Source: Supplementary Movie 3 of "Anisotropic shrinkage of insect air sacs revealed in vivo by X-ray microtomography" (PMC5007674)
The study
The authors use fast synchrotron X-ray phase contrast microtomography to follow the three-dimensional shape of the air-filled respiratory system in one live, mature bell cricket (Meloimorpha japonica), untreated, held still in a ventilated plastic container in normal oxygen at room temperature.

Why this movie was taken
It is one of four renderings of the same recording from different viewing angles (0, 90, 180 and 270 degrees); this is the 90-degree view. Single panel. The yellow-orange surface is the tracheal system, separated from other tissue by X-ray contrast; there is no dye or fluorescent marker. The region covers the reticular tracheae of the head and the branching tracheae of the prothorax, joined by four main trunks. The red arrow points to the air sac. Each volume took 0.5 s; the movie covers 13 to 38 s of the 75 s recording, and 1 s of movie is 5 s of real time. No clock or scale bar is shown.

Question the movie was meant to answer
How, if at all, do the air sac and the other tracheal tubes change shape over time during respiration, seen from this angle?

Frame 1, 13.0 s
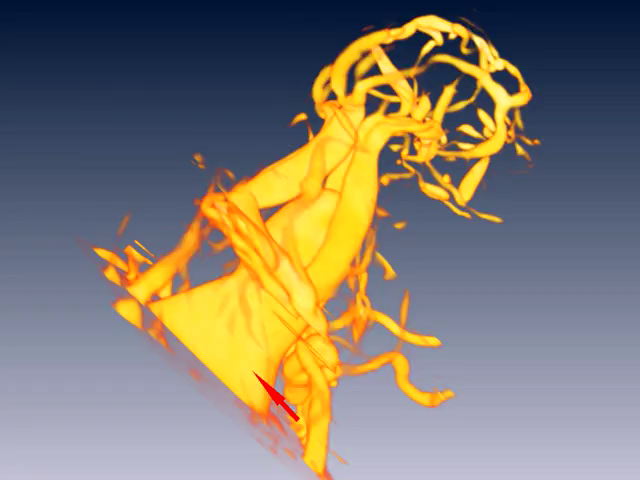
The cricket breathes through air-filled tubes that carry oxygen directly to its tissues, with little help from the blood. Branching prothoracic tracheae feed muscles and probably the forelegs, while four main trunks run through the neck to a network of looping tracheae in the head, which likely supplies the brain, eyes and mouthparts. The contrast is air against tissue, so the surface shows the gas space itself. In insects generally, tracheae are stiffened by spiral cuticular ridges, the taenidia, whereas air sacs have few or weak ones and yield easily. When abdominal muscles raise haemolymph pressure, compliant sacs are squeezed and act as bellows; when pressure falls, they refill, with spiracle opening and closing helping to set the direction of flow. The recording tests whether that happens here, and whether the tubes deform too.

At this moment the air sac is well filled: it spreads as a broad, almost flat-sided chamber with only shallow creases, and its straight rear edge is where the imaged volume ends. The neck trunks are wide and smooth, and the head loops are open and continuous, with no obvious collapse. One frame cannot say whether this is peak inflation or a pause between strokes.

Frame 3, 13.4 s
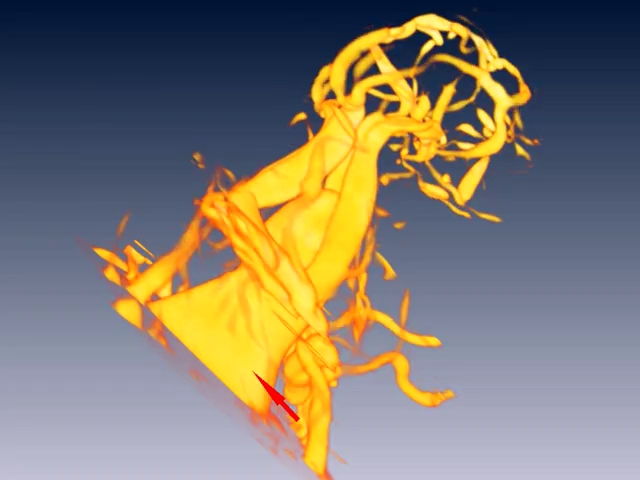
The cricket's air sac has begun a small movement: the dorsal edge of its rear part creeps outward, most clearly at the waist beside the folded trachea that crosses the trunk bases, so the gap there starts to close. The broad chamber between the neck trunks, which runs back beneath that trachea and forms the front lobe of the same sac, shows a faint new unevenness on its exposed face. The neck trunks and head loops hold their calibre, so the change is confined to the compliant sac and the stiffer tubes do not share it.

A rear wall moving outward means that pressure across it has shifted slightly toward filling, either because more air has arrived or because the load outside has eased. The movement is only about one per cent of the sac's breadth and spans one 0.5 s volume, so by itself it could be scan-to-scan variation; it needs to grow in the next volume. Gas flow and spiracle state remain unseen.

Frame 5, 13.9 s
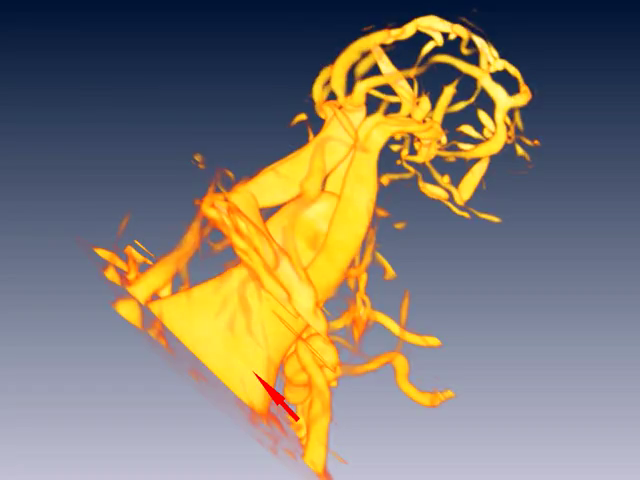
The front lobe of the air sac is compressed: the exposed wall of the chamber between the neck trunks caves in to form a distinct dimple. At the same moment the rear lobe does the opposite. Its dorsal edge bows further outward along most of its length, and the gap beside the crossing folded trachea almost closes. The near neck trunk and the head loops keep their calibre, so the movement belongs to the sac.

This reciprocal change argues against a uniform rise in haemolymph pressure, which would press on both lobes together. More probably a local load falls on the front lobe, perhaps from a neck or prothoracic muscle, and air displaced backward swells the rear lobe; the surface does not show airflow, so that transfer is inferred. In the view of the same recording from 0 degrees, the sac's front tip draws back in this volume too (Supplementary Movie 2), which supports a real compression of the lobe. Whether it is a single twitch or part of a rhythm cannot yet be told.

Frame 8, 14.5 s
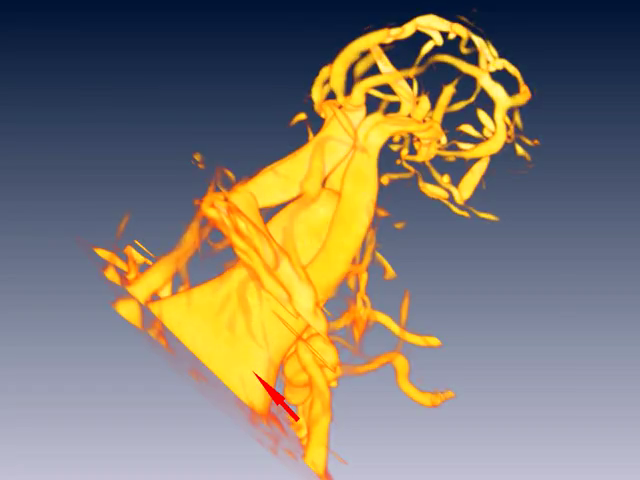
The front lobe's compression is passing off. The dimple between the neck trunks has gone within about 0.6 s and the exposed face is almost smooth, but the lobe has not fully recovered: its dorsal outline is now drawn inward, so the gap between it and the dorsal trunk is wider than a volume ago. The deformation has therefore involved more of the lobe than the dented patch. The elastic wall probably springs out as the load falls, unevenly around the lobe.

The rear lobe still bows outward, only slightly less than before, and the gap beside the folded trachea stays nearly closed. If air was pushed backward, little of it has returned yet. The trunks and head loops keep their calibre, so the sac alone acts as the yielding part here, and a compression lasting about two volumes has been seen without any matching change in the tubes.

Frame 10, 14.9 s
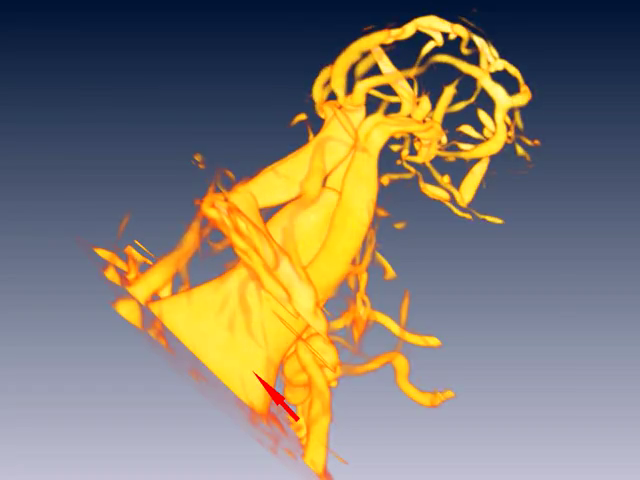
The front lobe is rounding out again: its face stays smooth and its dorsal outline moves back toward the dorsal trunk, so elastic recoil is restoring its volume after the brief squeeze. The rear lobe relaxes at the same time over most of its dorsal edge, while the waist beside the folded trachea remains bulged. This opposite recovery fits air moving back forward as the load ends, although the flow itself is not visible.

The fine tracheae toward the mouthparts shift slightly, but the whole head network shifts with them by a similar tiny amount, and the displacement is of the size that alternates between successive volumes. It is therefore best read as scan-to-scan variation, with no sign of feeding or of a mouthpart muscle acting. The trunks and head loops keep their calibre.

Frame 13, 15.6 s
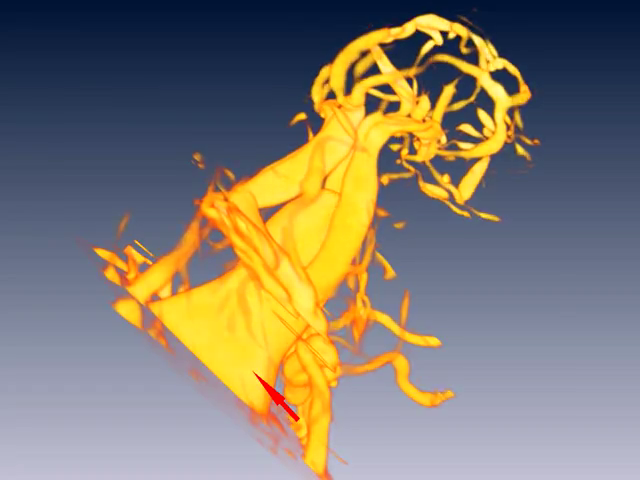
The air sac has settled after its first compression of the front lobe. The chamber between the trunks is round and smooth, and the rear lobe's dorsal edge has returned to where it began, except at the waist beside the folded trachea, which stays wide. So the two ends behave differently: the front lobe gave a pulse of roughly 1 s and recovered, while the waist of the rear lobe still holds its expansion.

This separation suggests that the waist is not simply following the front lobe's recoil. It may have its own slower load, such as a cycle of haemolymph pressure or of the muscles around it, or its wall may simply recoil more slowly. The neck trunks and head loops keep their calibre, as expected of tubes stiffened by taenidia. The fine tracheae toward the mouthparts show only the tiny back-and-forth shift shared by the whole head, so they add no evidence of movement there.

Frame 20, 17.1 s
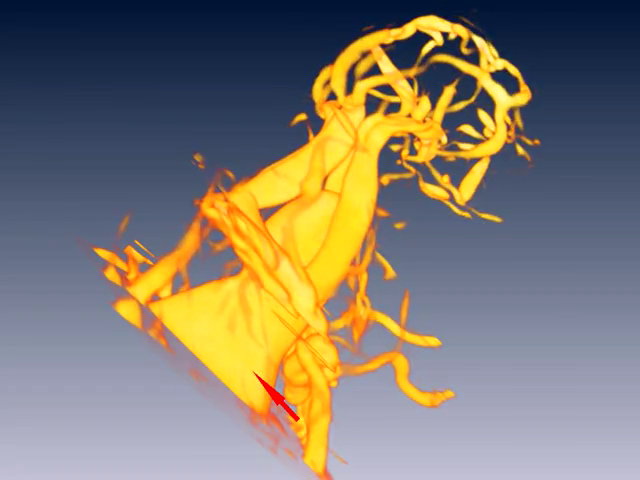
The rear lobe of the air sac is now emptying. Over 1.5 s its dorsal wall at the waist draws inward, away from the folded trachea, and the gap between them opens into a clear notch. The movement is progressive through three volumes, which separates it from the scan-to-scan variation, and it is slower than the brief squeeze of the front lobe. The wall moves by only a few per cent of the sac's breadth, so this is a shallow stroke and the sac stays largely full.

The front lobe remains smooth and round, and the trunks and head loops keep their calibre. A region that is broad and weakly stiffened would yield first to a small rise in surrounding haemolymph pressure, and the withdrawing waist fits that; a muscle pressing there is an alternative. The air it expels could leave through a spiracle or pass into the connected tubes, but neither is visible. The sac therefore ventilates partially and region by region.

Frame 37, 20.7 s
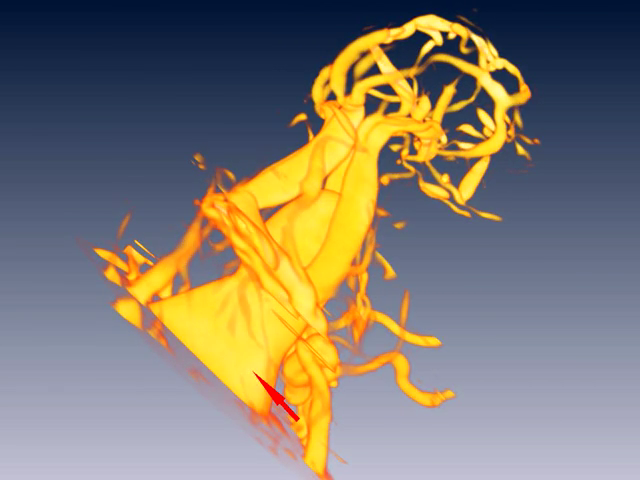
The rear lobe of the air sac completes a stroke and begins to refill. Its waist reaches its narrowest at about 17.5 s, stays drawn in until about 19.8 s, and then moves outward again, so by 20.7 s the notch beside the folded trachea is partly closed. Compression, hold and re-expansion are thus smooth and slow, lasting several seconds, in contrast to the short pulse of the front lobe at 13.9 s.

Re-expansion needs no muscle to pull the wall outward: when the surrounding pressure falls, stored elastic energy in the cuticle can draw air back in. That is the usual way a bellows-like sac refills in insects, but pressure and spiracles are not recorded here. The front lobe stays smooth throughout, and the neck trunks and head loops keep their calibre, so the movement is confined to the waist. Diffusion along the open tubes probably carries the gas onward into the head.

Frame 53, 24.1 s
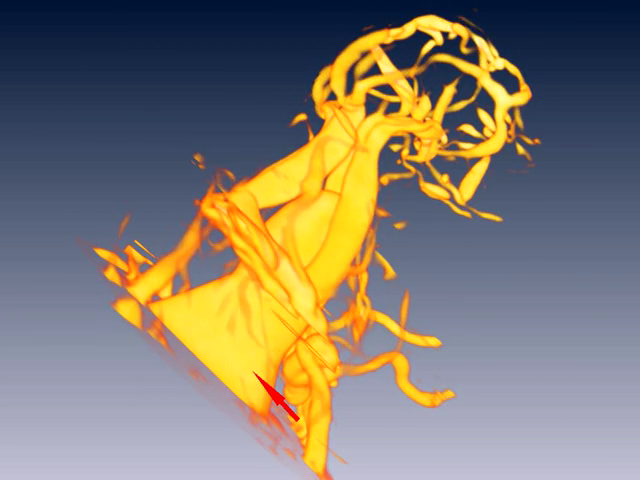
The rear lobe of the air sac finishes refilling and stays expanded. Its waist edge moves out toward the folded trachea and holds there for most of the interval, widest at about 23.7 to 23.9 s, so the notch is small again. With the narrow phase before it, the rear lobe now shows something close to a full cycle: expanded early, compressed from about 17 to 20 s, and expanded again.

The front lobe shows no dent and keeps a smooth face, so the two regions are not driven together. The rear lobe probably stays open by elastic recoil while the pressure around it is low, drawing in fresh air as it widens, though inflow is not visible. The neck trunks and head loops keep their calibre, and the head shows no movement beyond scan-to-scan variation. One cycle cannot establish a rhythm; a second compression of the waist after a similar interval would.

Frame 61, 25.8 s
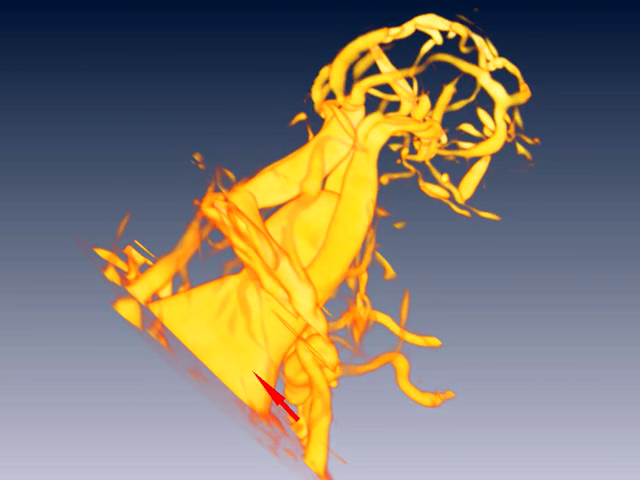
The front lobe of the air sac is squeezed a second time. Its exposed face becomes uneven at 24.8 to 25.0 s, then hollows from about 25.2 s and is deepest on this side at 25.8 s. The hollow is shallower here than at 13.9 s, but it clearly exceeds the volume-to-volume variation, and from 0 degrees the lobe's front tip draws back in the same volumes (Supplementary Movie 2). The two pulses are about 11 s apart.

The rear lobe again responds the opposite way: its dorsal edge bows out briefly at 25.2 to 25.6 s, as it did in the first pulse, and then falls back. A repeated reciprocal response supports a local load on the front lobe that pushes air backward, more than a general rise in haemolymph pressure, although airflow is inferred. At the end of the interval the waist is starting to draw inward once more, so its own slow compression may be returning. The trunks and head loops keep their calibre.

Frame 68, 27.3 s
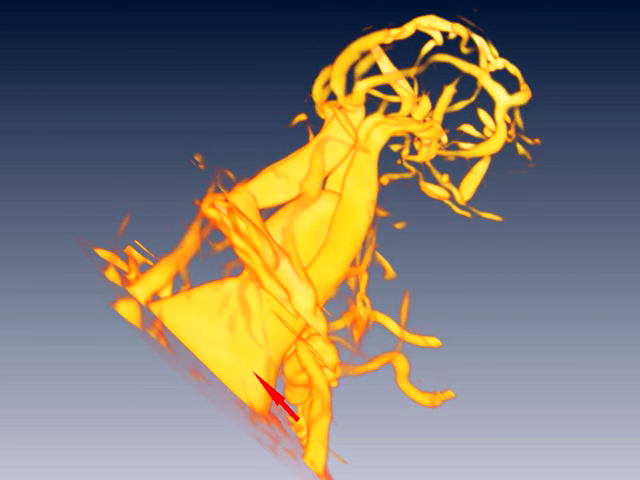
The rear lobe of the air sac is compressed again while the front lobe recovers. The waist draws inward from 25.8 s and is at its narrow position by about 26.2 s, reopening the notch beside the folded trachea. This narrowing starts about 8.5 s after the previous one, so the waist now shows two similar compressions, the first evidence of a slow rhythm.

The hollow on the front lobe's face fades over the first volumes and is gone by about 26.7 s, again probably by elastic recoil. The waist's narrowing overlaps this recovery, so the air squeezed from the rear could help to refill the front, but a passage of air between them cannot be seen. The neck trunks and head loops keep their calibre. The pressure or muscle load therefore seems to reach only the compliant walls of the sac, and the tubes keep an open gas path to the head throughout.

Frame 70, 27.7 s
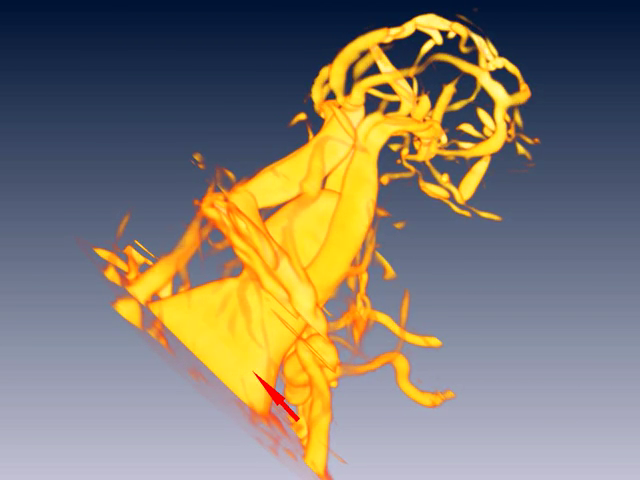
The rear lobe of the air sac holds its compressed state: the waist stays drawn in and the notch beside the folded trachea stays open. The front lobe is smooth and round. This is the next volume after the last, so the lack of change shows that the narrow phase is a hold lasting more than one scan, as in the first compression, and not a brief twitch.

A sustained narrow waist means that the load on its wall persists, probably a steady rise in local haemolymph pressure or a muscle staying contracted. Such a hold would keep some air expelled from the rear lobe if a spiracle is open, or keep it pressurised if the spiracles are shut; the surface cannot distinguish these. The trunks and head loops keep their calibre, so the held pressure is too small, or too local, to deform stiffened tubes.

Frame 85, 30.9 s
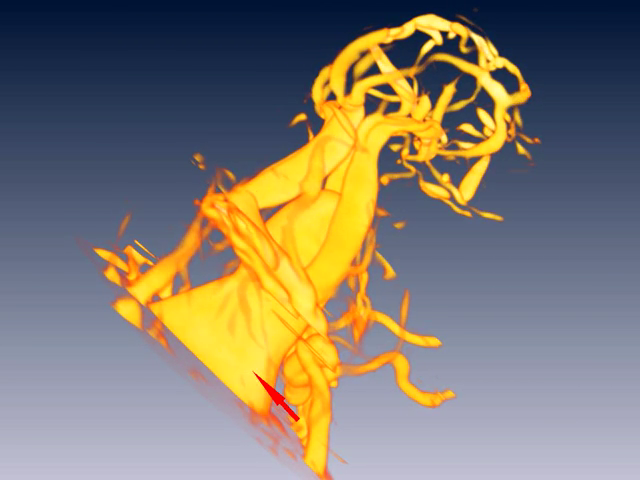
The rear lobe of the air sac refills for the second time. Its waist stays narrow until about 29 s, then moves outward, and by about 30 s it has returned to its wide position beside the folded trachea, where it remains at 30.9 s. The narrow phase lasts about 3 s, close to the first, and re-expansion follows the previous one by nearly 9 s. The slow movement is therefore repeating with a similar form, as a driven rhythm would.

The front lobe stays smooth through this refill and shows no pulse, so the two parts of the sac are not on the same timing. Recoil of the waist probably draws in air as the surrounding load falls. The folded trachea that crosses the trunk bases keeps its course, and its creases vary only from scan to scan, so it does not visibly join the stroke. The neck trunks and head loops keep their calibre.

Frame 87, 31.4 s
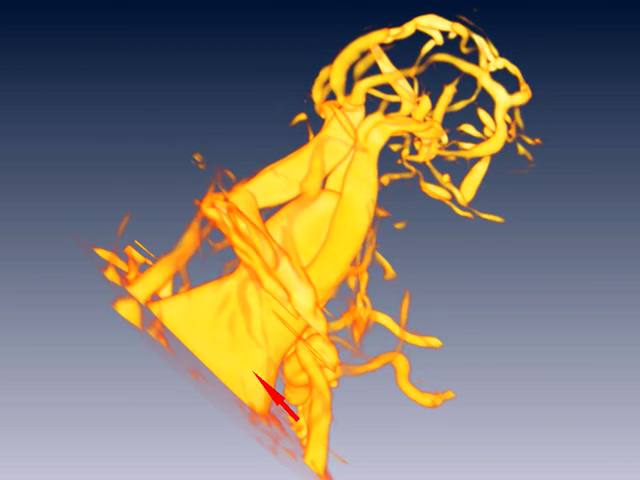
The rear lobe of the air sac holds its expanded state: the waist remains wide and the notch beside the folded trachea stays small, while the front lobe's face is smooth. Nothing moves over this single volume, which places the animal in the expanded phase between two compressions, with the load on the waist probably low.

The fine tracheae toward the mouthparts sit very slightly farther from the neck without narrowing, but shifts this small come and go between volumes across the whole head, so they are no evidence of an appendage movement. The folded trachea's creases have not deepened, and the trunks and head loops keep their calibre. The tubes have so far stayed still through every movement of the sac, which fits walls stiffened by taenidia beside a sac that yields more easily.

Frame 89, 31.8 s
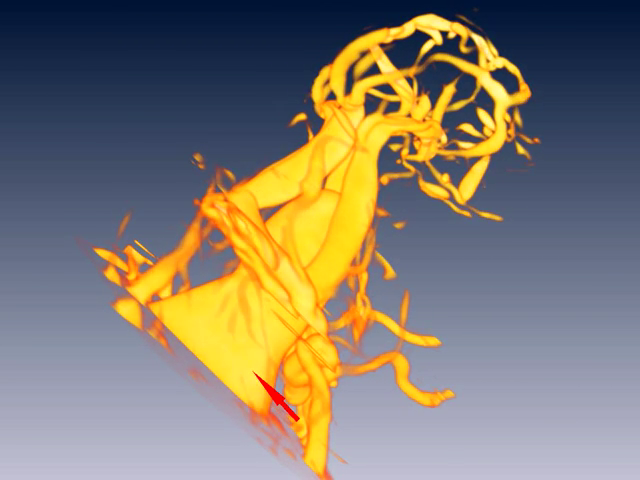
The rear lobe of the air sac remains expanded, its waist perhaps slightly fuller than at 31.4 s, and the front lobe stays round and smooth. The sac is therefore still in its filled phase, about 2 s after it finished re-expanding, with no sign that the next compression has begun. The creases beside the folded trachea vary by no more than they do from scan to scan.

The filled phase probably reflects low pressure outside the waist and elastic recoil within its wall, giving time for fresh air to mix into the sac by diffusion. The fine tracheae toward the mouthparts slip marginally back toward the neck, as they do between many successive volumes, so the shift carries no sign of behaviour. The trunks and head loops keep their calibre.

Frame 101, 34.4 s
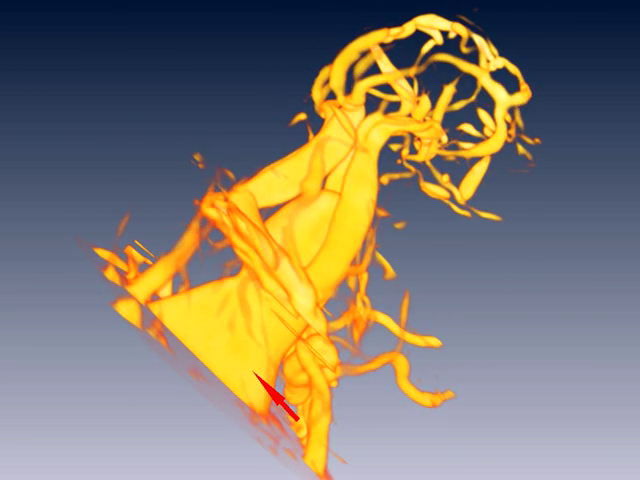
The rear lobe of the air sac enters a third compression. Its waist stays wide until about 33.7 s, then draws inward within about two volumes, and by 34.4 s the notch beside the folded trachea is open again. The onsets at about 17, 26 and 34 s are roughly 8.5 s apart, so the rear lobe is being compressed rhythmically and the movement is a ventilation stroke, though a shallow one.

The front lobe is smooth and round during this onset, so the waist can narrow without the front lobe being dented. A pressure that acted equally on the whole sac would not be expected to leave it so round, unless its wall is stiffer here. Regional differences in wall stiffness, or separate muscles pressing on the two lobes, could produce this. The neck trunks and head loops keep their calibre, and the folded trachea does not visibly join in.

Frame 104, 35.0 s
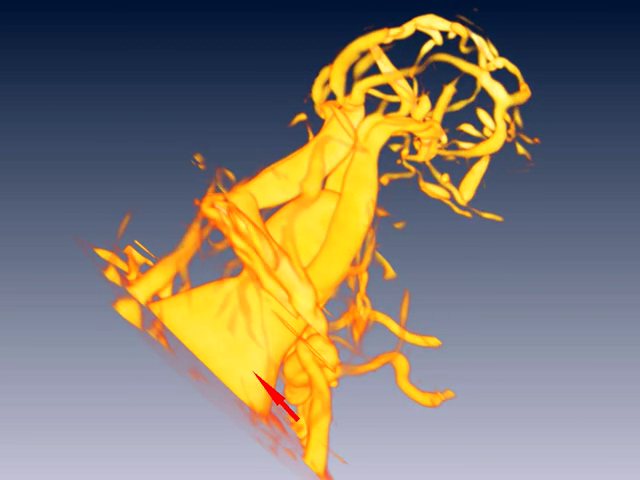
The rear lobe of the air sac holds its third compression: the waist stays drawn in and the notch beside the folded trachea stays open, while the front lobe remains smooth. As before, the narrow phase outlasts a single scan, so the load on this wall is being maintained and the lobe is not simply recoiling at once.

Holding the lobe partly emptied would help exchange if an open spiracle let the displaced air out, but that outlet is not in view. The ridges of the folded trachea look slightly altered near its dorsal end, yet they vary as much between other volumes, and its course is unchanged; it does not appear to take part. The neck trunks and head loops keep their calibre, leaving a steady gas path to the head while the sac does the moving.

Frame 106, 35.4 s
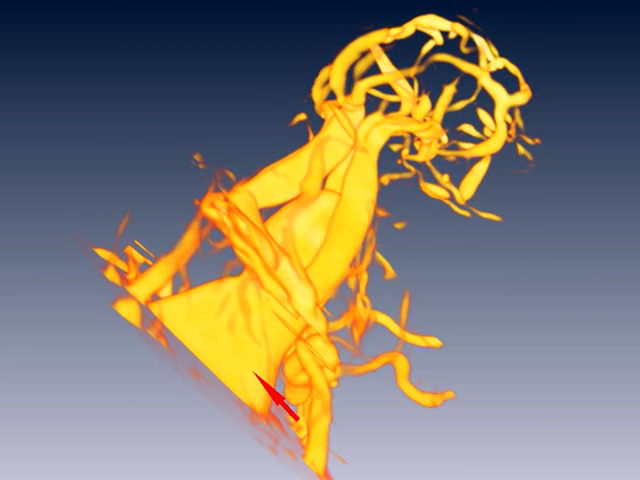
The front lobe of the air sac starts to change shape while the rear lobe is still compressed. The exposed face of the chamber between the trunks becomes uneven, just as it did at 25.0 s immediately before the second hollow, so a third pulse of the front lobe may be beginning. The interval since that earlier unevenness is about 10.5 s, close to the 11 s between the first two pulses.

The rear lobe's waist is still drawn in, with the notch beside the folded trachea wide open. The two motions therefore overlap here, whereas the first front pulse came while the waist was wide. That makes it unlikely that one simply causes the other; they probably have separate loads and different periods. The neck trunks and head loops keep their calibre.

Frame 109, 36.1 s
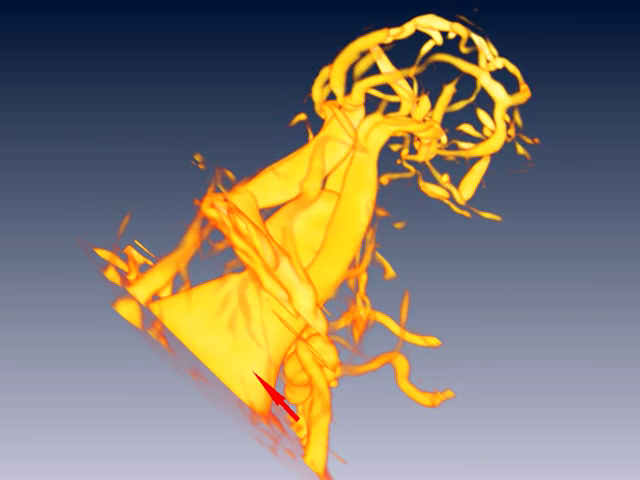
The front lobe of the air sac is being squeezed a third time: its exposed face flattens and begins to hollow, with a sharper shoulder on the dorsal side. At the same moment the rear lobe is released from its compression. Its waist moves outward, its dorsal edge bows out beyond its usual position, and the notch beside the folded trachea shrinks.

This is the third time that compression of the front has come with swelling of the rear. The most likely explanation is that pressure on the front lobe drives air backward into the more compliant rear, which would widen even without its own load being removed; relaxation of whatever was pressing on the waist could contribute. The neck trunks, folded trachea and head loops hold their calibre, so the exchange of shape is within the sac, and it is rapid, occurring within about one volume.

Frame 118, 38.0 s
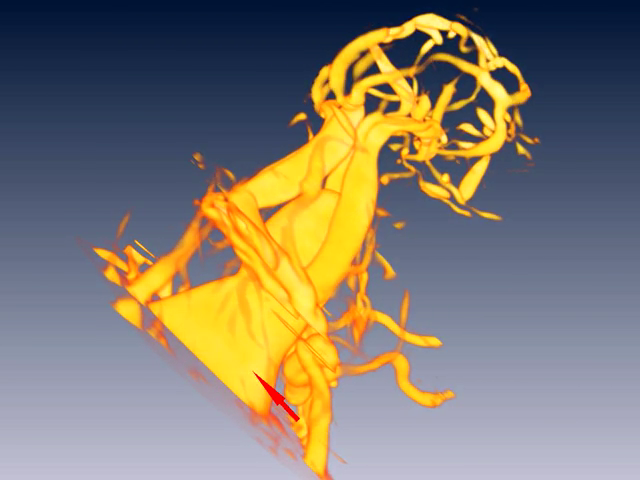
The front lobe of the air sac completes its third pulse. The hollow becomes a distinct dimple at about 36.5 to 36.7 s, as deep as the first, and is gone by 36.9 s, after which the face stays smooth. The rear lobe stays bowed outward during the dimple, then falls back, and at 38.0 s its waist lies between its narrow and wide positions.

The sac therefore moves in two ways. Its front lobe gives brief pulses about 11 s apart, each lasting roughly 1 to 2 s, while the waist of its rear lobe narrows and refills slowly about every 8.5 s. Different periods in neighbouring parts of one sac suggest different loads or wall stiffnesses; which muscles or pressures drive them is not shown. The trunks and head loops keep their calibre to the end, so the sac is the moving part and the tubes act mainly as open conduits.

